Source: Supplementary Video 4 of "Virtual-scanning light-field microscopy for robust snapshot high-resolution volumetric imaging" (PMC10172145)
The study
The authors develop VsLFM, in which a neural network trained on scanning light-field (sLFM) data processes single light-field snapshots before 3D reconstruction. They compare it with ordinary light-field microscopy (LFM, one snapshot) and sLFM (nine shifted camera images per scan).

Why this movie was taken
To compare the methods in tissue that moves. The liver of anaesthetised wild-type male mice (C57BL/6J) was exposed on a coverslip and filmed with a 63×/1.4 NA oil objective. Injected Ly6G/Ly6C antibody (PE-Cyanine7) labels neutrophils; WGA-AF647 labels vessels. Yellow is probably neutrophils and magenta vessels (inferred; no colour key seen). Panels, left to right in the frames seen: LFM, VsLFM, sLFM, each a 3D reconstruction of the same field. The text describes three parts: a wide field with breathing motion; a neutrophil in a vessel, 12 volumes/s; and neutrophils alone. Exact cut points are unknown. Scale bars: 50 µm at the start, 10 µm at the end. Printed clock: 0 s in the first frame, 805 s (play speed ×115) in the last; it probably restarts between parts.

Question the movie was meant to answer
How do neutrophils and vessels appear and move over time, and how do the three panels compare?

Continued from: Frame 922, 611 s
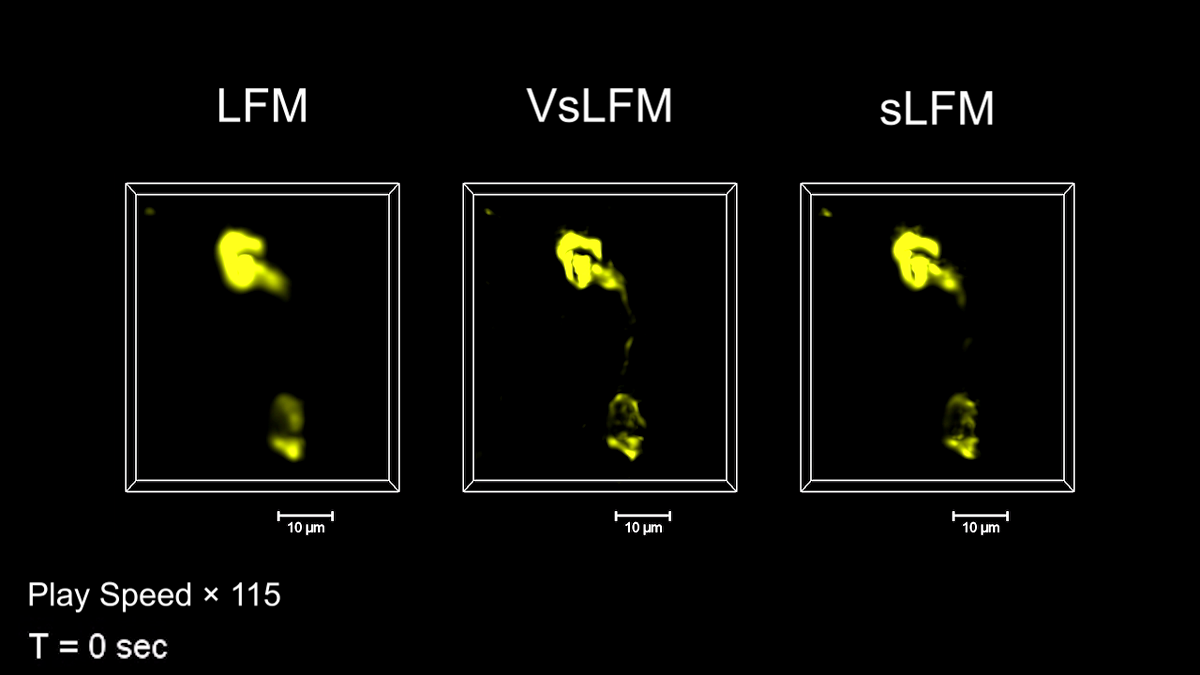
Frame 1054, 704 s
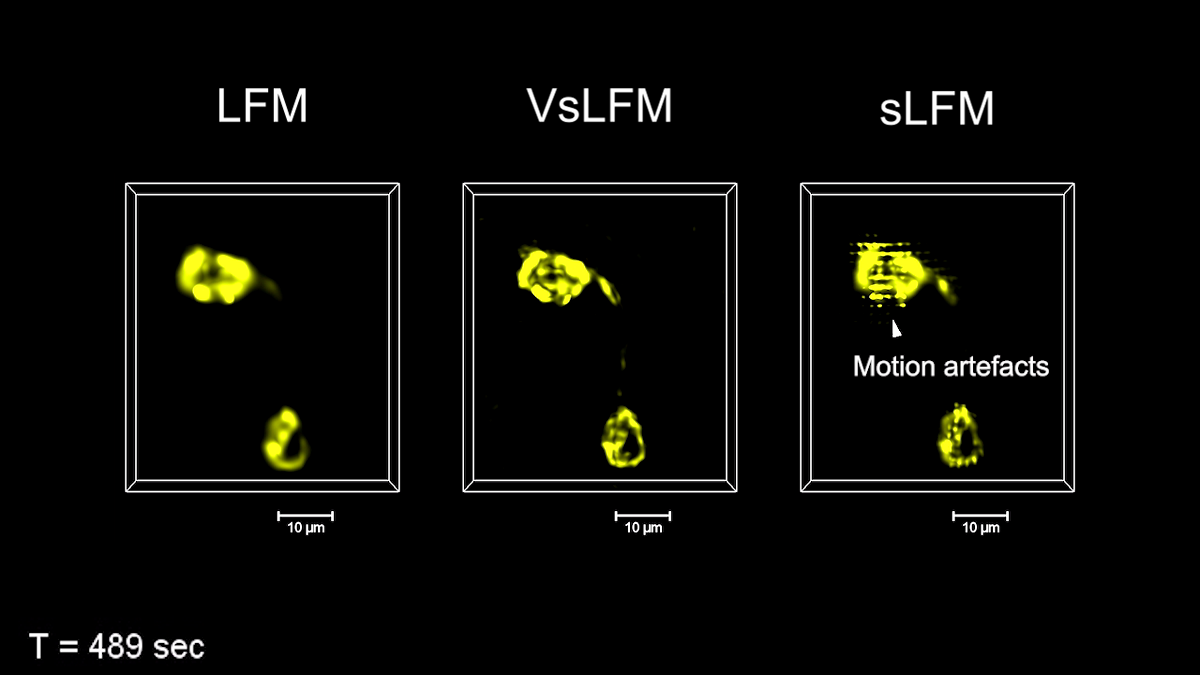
Over 489 s the upper cell, probably a neutrophil, repeatedly remodels with little net travel. Its body goes from hooked to branched, two-lobed, compact, triangular and then oval, shifting a few micrometres away from the lower cell by 287 s and back by 489 s. The net shift is only about 6 µm, so this looks more like probing than persistent crawling. Actin-driven protrusion and myosin contraction are plausible drivers, though blood could also push on it.

The strand persists, with its lower part staying in line with the lower cell while its upper end follows the body. From about 231 to 356 s the body draws clear of the brightest piece of the stub, and at 287 s only a fine thread joins them; by 397 s body and stub are in contact again. sLFM also shows the strand at 93 s, so it is unlikely to be a network invention. A membrane tether or retraction fibre fits best, but whether it joins the two cells remains unclear.

The lower cell stays in place. It looks like a clearer ring from 79 s, but both cells and the strand dim together up to 65 s and then sharpen at once in all three panels, so a shift and recovery of focus is likelier than a change in that cell, and part of the upper cell's change at that step may share this cause.

In sLFM, the upper body bands slightly at 397 s and strongly at 489 s, while the strand's stub and the lower cell are much less disturbed. This favours rapid local motion, perhaps swaying in flow, over breathing.

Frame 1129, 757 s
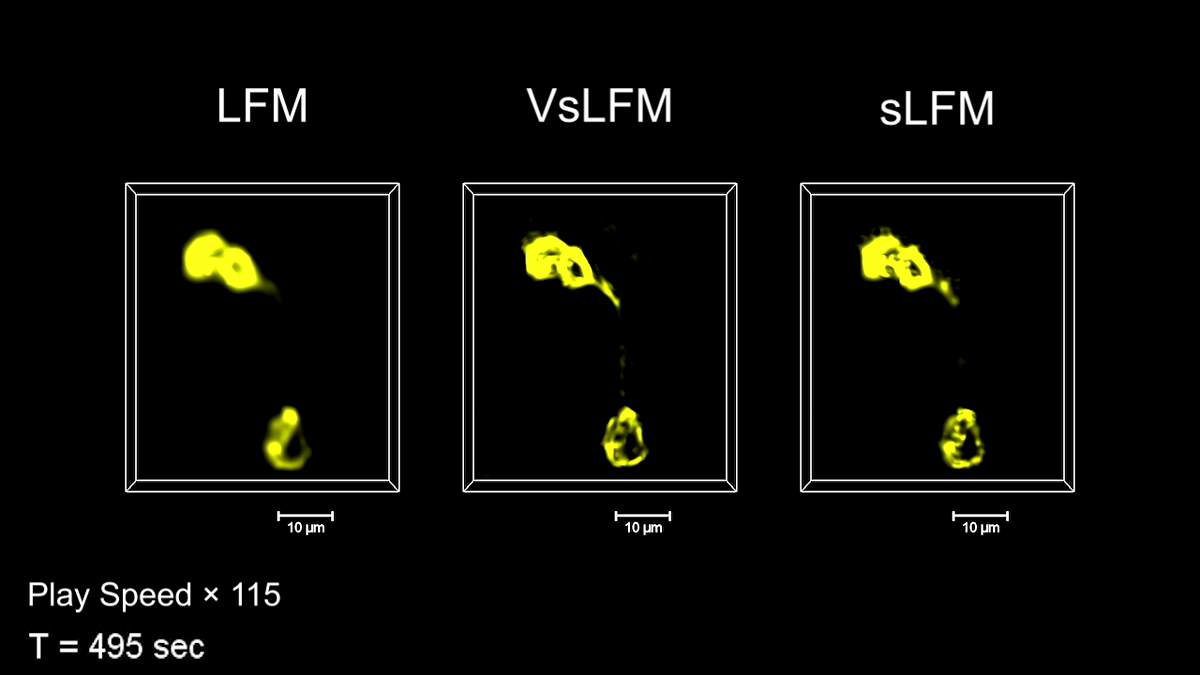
The upper cell, probably a neutrophil, swings and changes shape within only 6 s of recording time, since the clock mostly stood still at 489 s. Its broad oval body becomes two lobes, each about 7–8 µm across, with a dark centre in the one nearer the stub. The body shifts roughly 2–3 µm away from the lower cell, while the stub, the faint strand and the lower ring barely move.

That is about 25 µm per minute, somewhat above typical crawling. With the stub fixed, it looks more like a body pivoting on an anchored tail than whole-cell migration. Blood pushing on a tethered cell would fit; fast myosin-driven contraction is also possible. The two lobes could be one constricted cell or two touching cells.

The upper body is no longer banded in sLFM, so its fast motion was probably a brief burst. At 489 s the bands reached beyond the VsLFM outline toward the present position, consistent with sLFM mixing several positions during this swing.

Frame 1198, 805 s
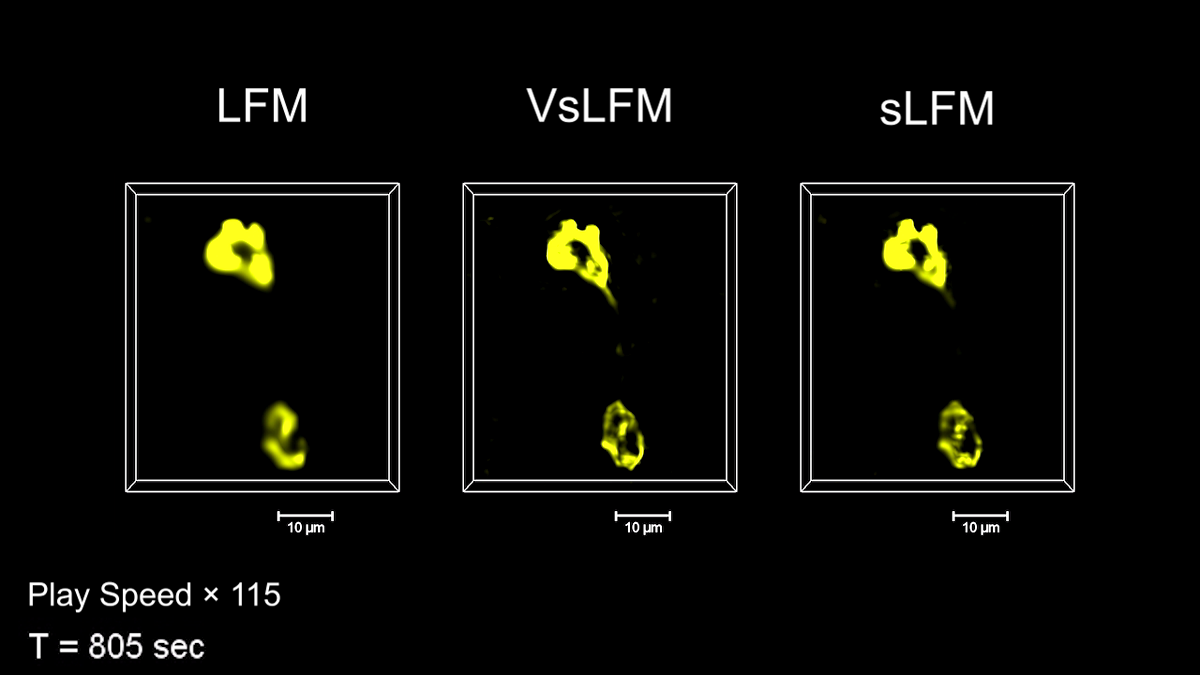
The upper cell, probably a neutrophil, keeps remodelling around a tail that stays in line with the lower cell. Its two lobes give way to a triangular body with a pointed protrusion by 551 s, then to a rounder, lobed body by 648 s and a ring about 12 µm across with small knobs by 805 s. The body ends only about 4 µm from its 495 s position, so the authors' "high-speed migration" fits rapid shape change better than sustained crawling. Continued cycles of protrusion and contraction are likely, although flow could also swing the body.

The tail changes length along one line: in VsLFM its bright part reaches about 4 µm further toward the lower cell by 578 s, then draws back about 7 µm by 731 s. That would fit a membrane process being stretched and then retracted, or membrane flowing along a thin fibre. The strand beyond it comes and goes rather than breaking once, almost vanishing at 745 and 786 s but showing again between, with mainly a punctum left at 805 s, so rupture is unproven.

The lobes' incorporation into one ring favours a single folded cell over two touching cells, without excluding the latter. Its dark centre could be unlabelled interior or an enclosed gap. The lower cell stays lodged or adherent.

In sLFM the upper body bands strongly again at 509–523 s, and more weakly at 551–565 s, while the lower cell stays intact. The fast local motion therefore recurs in bursts, which VsLFM captures without banding.

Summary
Liver sinusoids carry blood between hepatocyte plates, and leukocytes may pass through, lodge or change shape in place. WGA outlined the sinusoid walls, and Ly6G/Ly6C antibody marked probable neutrophils. Part I was held at 0 s throughout, so no cell behaviour could be followed. Banded vessels in sLFM imply that the tissue was moving, probably with breathing or heartbeat, which the authors name in that part's title.

In Part II, blood carried one rounded cell about 10 µm wide along a sinusoid. It entered by about 0.71 s, reached roughly 160 µm/s, nearly stopped between about 1.25 and 1.42 s (about 3 µm in all), then sped up again to 90–170 µm/s. It passed the top of the neighbouring leukocyte strand at about 1.83 s, left along the wall beyond it and was gone by 2.06 s. The walls, the strand and another rounded leukocyte stayed put to 3.67 s, so those leukocytes are probably adherent or lodged.

In Part III, over 805 s, one cell repeatedly remodelled around a tail that stayed in line with the cell below. Its outline went from hooked to lobed, triangular and finally ring-like, with little net travel. The cell below it stayed in place. Actin-driven protrusion and myosin contraction are plausible, but flow could also swing the body.

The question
The movie answers partly. Blood-borne transit is clear (Part II, 0.71–2.0 s), and so is shape change (Part III, 0–805 s). Sustained crawling, release of a cell held for longer than a fraction of a second, and breathing motion over time were not seen.

LFM keeps moving cells whole but blurs walls and loses thin processes. VsLFM keeps them whole and resolves paired walls and the tail. sLFM matches that detail in still structures, as at 3.67 s and 805 s, but bands moving tissue (Part I, 0 s), spreads the flowing cell into a trail that even precedes it (0.40 and 1.167 s) and bands the remodelling cell (489 and 509 s). Without an independent reference, the finest VsLFM texture remains unverified.

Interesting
The flowing cell slowed from about 160 to 13–24 µm/s, where the lumen narrowed from 8–10 to about 7 µm beside a WGA-labelled bulge, and was oval soon afterwards. This probably reflects the time needed to deform into a tighter stretch, though brief adhesion or pulsing flow could contribute. I am confident that it slowed but only moderately sure why; tracking many cells alongside labelled red cells, with adhesion blockade, would help.

A leukocyte strand about 35 µm long resisted flow near a probable sinusoid junction. It could be one stretched cell or several in file. I am fairly sure it is stationary and unsure of its composition; nuclear and membrane labels, with Ly6G-specific antibody to exclude monocytes, would count the cells.

The remodelling cell's tail lengthened and drew back along one line, while a faint strand toward the lower cell came and went. This could be a retraction fibre or tether anchoring a cell against flow. I am fairly confident of the tail but not of a link between cells; a membrane reporter with labelled vessels and plasma, plus integrin or myosin inhibition, could separate anchoring, contraction and flow.

